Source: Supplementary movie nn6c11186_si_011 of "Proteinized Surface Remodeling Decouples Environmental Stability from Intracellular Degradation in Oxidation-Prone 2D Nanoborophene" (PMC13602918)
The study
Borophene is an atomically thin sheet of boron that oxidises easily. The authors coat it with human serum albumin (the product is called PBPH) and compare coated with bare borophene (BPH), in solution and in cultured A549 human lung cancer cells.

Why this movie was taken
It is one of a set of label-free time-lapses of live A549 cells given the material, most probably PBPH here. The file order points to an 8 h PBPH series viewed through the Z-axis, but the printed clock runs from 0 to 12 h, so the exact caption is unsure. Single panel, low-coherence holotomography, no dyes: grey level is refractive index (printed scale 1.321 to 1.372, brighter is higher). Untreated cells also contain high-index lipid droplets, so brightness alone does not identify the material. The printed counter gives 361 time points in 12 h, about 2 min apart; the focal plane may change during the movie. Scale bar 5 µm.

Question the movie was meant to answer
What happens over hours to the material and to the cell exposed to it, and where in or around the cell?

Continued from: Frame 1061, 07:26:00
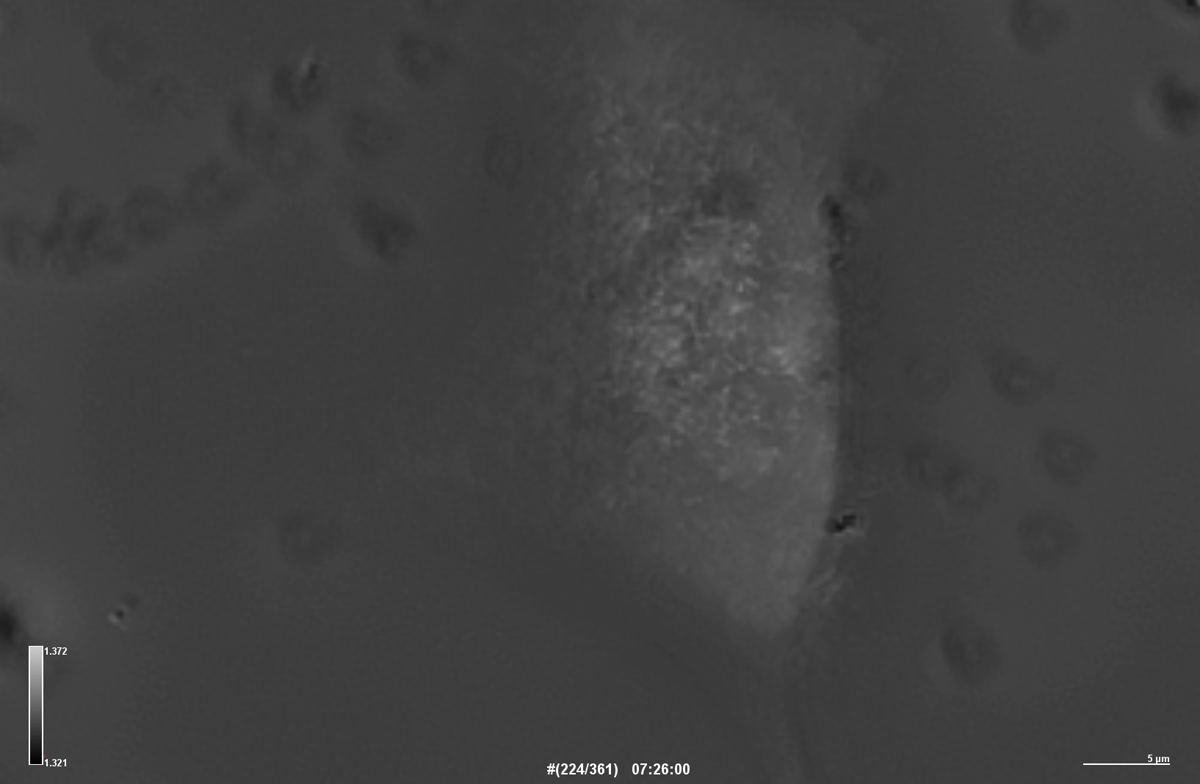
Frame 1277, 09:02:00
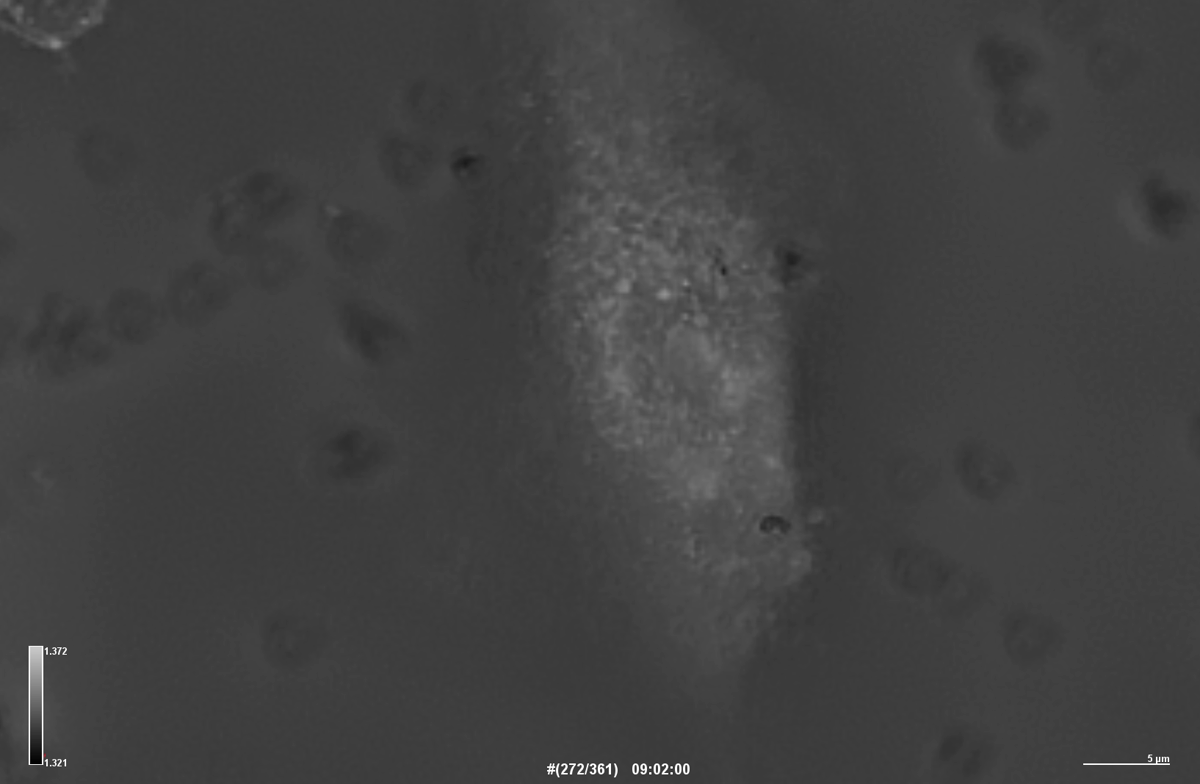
The cell has begun to migrate toward its broad end, carrying particles on its surface. Relative to particles fixed on the dish, the nucleoli at 08:30 lie about 4.5 µm further toward the broad end than at about 07:05, roughly 3 µm/h, and the body looks narrower, with the pointed side lobe no longer seen at this focus. The tail trails behind, as in other crawling cells.

The compact particle reverses again: from the margin at 07:26 it is back about 1–1.5 µm inside by 07:58. It also advances roughly 5 µm along the flank by 08:46, about as far as the nucleus moves, so it is mostly riding with the cell. It alternates between bar and hook shapes, probably flexing under tugs from microvilli. Membrane projections beside it at 08:30 and 09:02 could be tethers. The larger flank aggregate stays near its dish position while the nucleus approaches it. A second dark piece appears beside it from 08:14, by splitting or a new arrival, and by 09:02 a small, sharp speck lies inside it among dense granules, possibly a vacuole.

From about 08:40 a thin-walled ring 2–3 µm wide stands on the upper surface away from the flank, joined by a second by 08:54. These could be small blebs or membrane loops, although the nucleoli are intact. A neighbouring cell enters view largely because the field shifts.

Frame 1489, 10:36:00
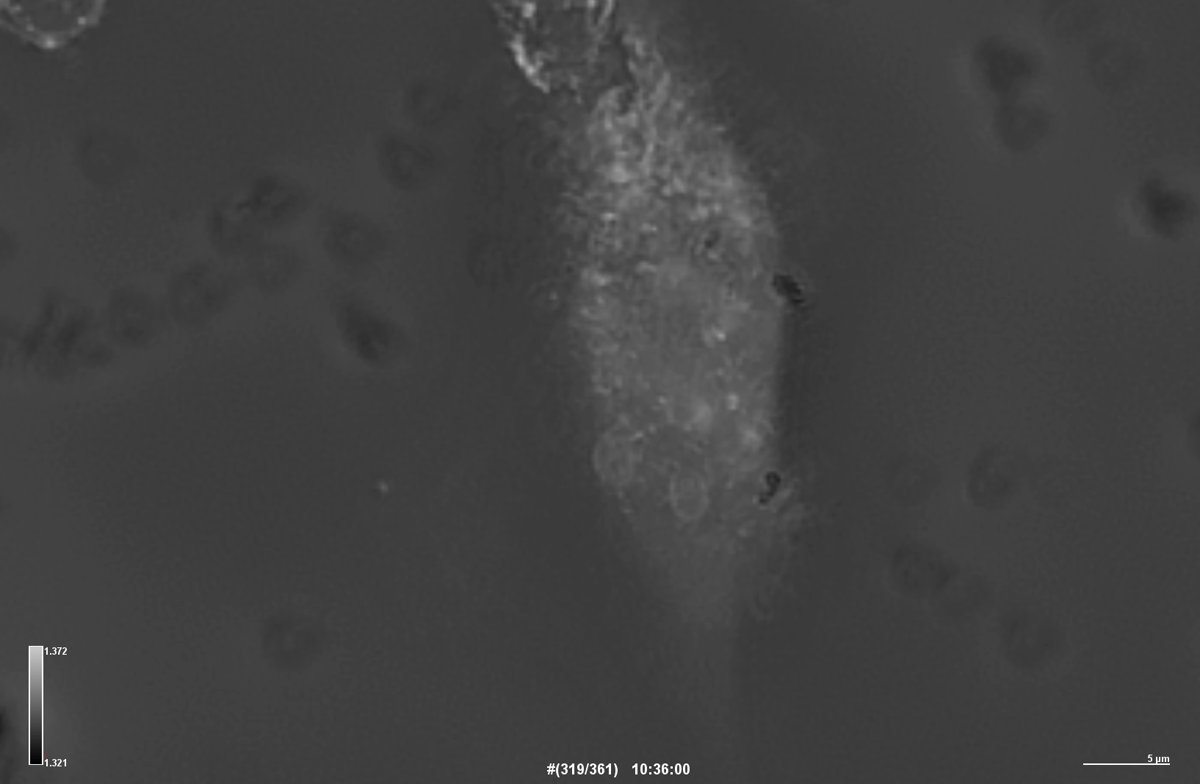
The cell keeps migrating toward its broad end, its surface clusters moving back and forth on top of that advance. The nucleus moves about another 4.5 µm relative to the dish between 08:30 and 10:36, roughly 2 µm/h.

The compact particle advances about 4 µm in the same direction by 10:20, mostly carriage by the cell, then slips back about 2 µm, lengthening and bending as it goes. The flank aggregate is drawn up to 2 µm inside the margin by 09:18–09:34, with a small grain on its inner side, and is back at the edge by 10:36. These short reversals are not shared by the nucleus, so local tugging by cortical actin or microvilli probably adds to the carriage. Neither cluster is clearly engulfed. A dark body about 1 µm wide, 4–5 µm inside the aggregate at 10:36, may be a grain or a vacuole.

Dense, high-index folds appear at the leading end by 10:20 and spread by 10:36, probably vigorous ruffling at the front of a migrating cell, although an overlapping neighbour is possible. Two thin-walled rings, 2–3 µm wide, are clear by 09:10 and still there at 10:36, sharpest when focus is above most of the cell. They could be small blebs, ruffle loops or surface vesicles, so I cannot exclude blebbing. Lasting well over an hour is unlike a typical rapidly retracting bleb, and injury is not established.

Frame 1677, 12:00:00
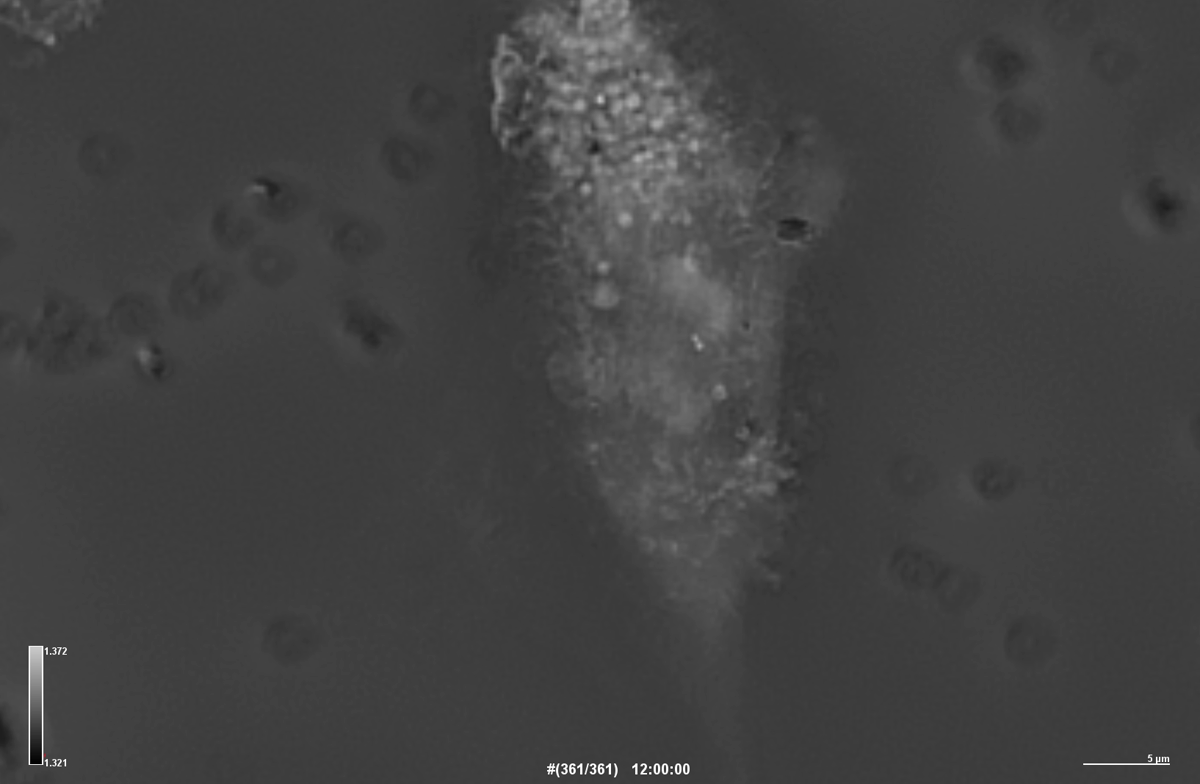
The cell ends the 12 hours without obvious injury, still carrying material at its surface. Its advance has stalled: from about 10:56 the nucleus stays within about 1 µm of its place relative to the dish, some 10 µm nearer the broad end than at 07:05. At 11:18 a smooth, continuous nuclear envelope encloses two large nucleoli and a smaller one, with no condensation or fragmentation.

At 10:42 sharp membrane folds run well back over the leading end, supporting spreading ruffles; as focus then descends, that end proves packed with round, dense granules, probably lipid droplets, lysosomes or lamellar bodies. In the nuclear plane at 05:52 such granules lay beside the nucleus and at its tail-side pole, so they have probably been redistributed to the front. A folded sheet remains at the leading corner at 12:00. Low-index bodies up to 1 µm wide among the granules are probably endocytic vacuoles, but PBPH inside them is unproven.

From about 11:04 the flank aggregate, assuming it is the same one, moves roughly 5 µm toward this end while nucleus and dish particles stay put, probably hauled by cortical actin. The compact particle is lost near a knobby, probably ruffled patch, leaving dark specks that could be fragments, vacuoles or partly enclosed material. The two rings are sharp at 10:42, then lost as focus descends. A particle on the opposite flank at 11:46 is gone by 12:00. A faint bulge beside the aggregate at 12:00 may be a bleb or thin protrusion.

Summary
This A549 cell presents a microvilli-covered, actin-driven surface that catches particles, and the cell itself moves. It begins spread and polarised among scattered particles (00:00). Clusters, probably PBPH, adhere within minutes, while other particles only brush past. Over the first 74 min the nucleus shifts about 6–7 µm toward the tail and the microvillar flank, then rests. Tail-edge clusters reach the upper surface by about 03:00, and a cluster travels roughly 7 µm across it (about 04:06–05:10).

From about 05:30 the broad end ruffles and fills with cytoplasm, and from about 07:05 the nucleus follows, about 10 µm by 10:56 relative to the dish (2–3 µm/h). The side lobe is lost, and the triangular cell becomes a spindle with a trailing tail and a ruffled front packed with granules. Surface clusters ride along while slipping back and forth.

One round low-index body beside the nucleus, 1.5–1.7 µm wide, can be followed from about 01:16, sharp at 01:34 and 05:40–05:52 and as a blurred disc between. The nuclear envelope and nucleoli look intact whenever in focus, last clearly at 11:18. Much apparent change in cell size before then reflects focal plane and magnification.

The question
Partly. Material, probably PBPH, adheres to the microvillar surface and is carried there for hours. Clusters staying sharp above the cell show this best (03:40, 04:22, 05:10, with a particle again at 06:02), as does the flank aggregate at 12:00. Uptake is not demonstrated. The long-lived perinuclear body is probably inside the cell and is not the surface cluster, because both are seen at once at different depths. Its contents are unknown: it reads darker than the medium, as dish particles do, but so does a large, smooth, vacuole-like body in a companion movie. Aggregates flex and perhaps split; dissolution or oxidation cannot be judged. The cell survives and migrates without obvious injury, although two thin-walled rings at 08:54–10:42 and a bulge at 12:00, possibly small blebs, remain unexplained. One cell, without an untreated control, cannot establish safety or a coating effect.

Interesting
1. Clusters travel both inward and outward over the microvilli and also ride with the migrating cell. This could mean flexible tethering that delays or prevents uptake. I am confident of the movement, less so of particle identity or mechanism. Labelled PBPH imaged with a live actin marker, with and without actin or myosin inhibitors, would test it.

2. A perinuclear body ringed by dense granules appears to last more than four hours. It could be a phagosome or macropinosome meeting lysosomes, or a fluid vacuole that stays unresolved. Its persistence is likely, though its track rests partly on a blurred image. Fluid-phase dextran, LAMP1 and labelled PBPH would identify it, and boron mapping by electron microscopy would test for material inside.

3. The cell turns from a spread triangle into a migrating spindle, and its granules move from beside the nucleus to the front. Ordinary A549 crawling could explain this; an effect of the material is possible but untested. The movement is clear, the granule shift fairly so. Granules also pack one end of the cell at the start of a companion PBPH movie. Tracking many treated and untreated cells, with neutral-lipid, LAMP1 and ABCA3 markers, would separate these.

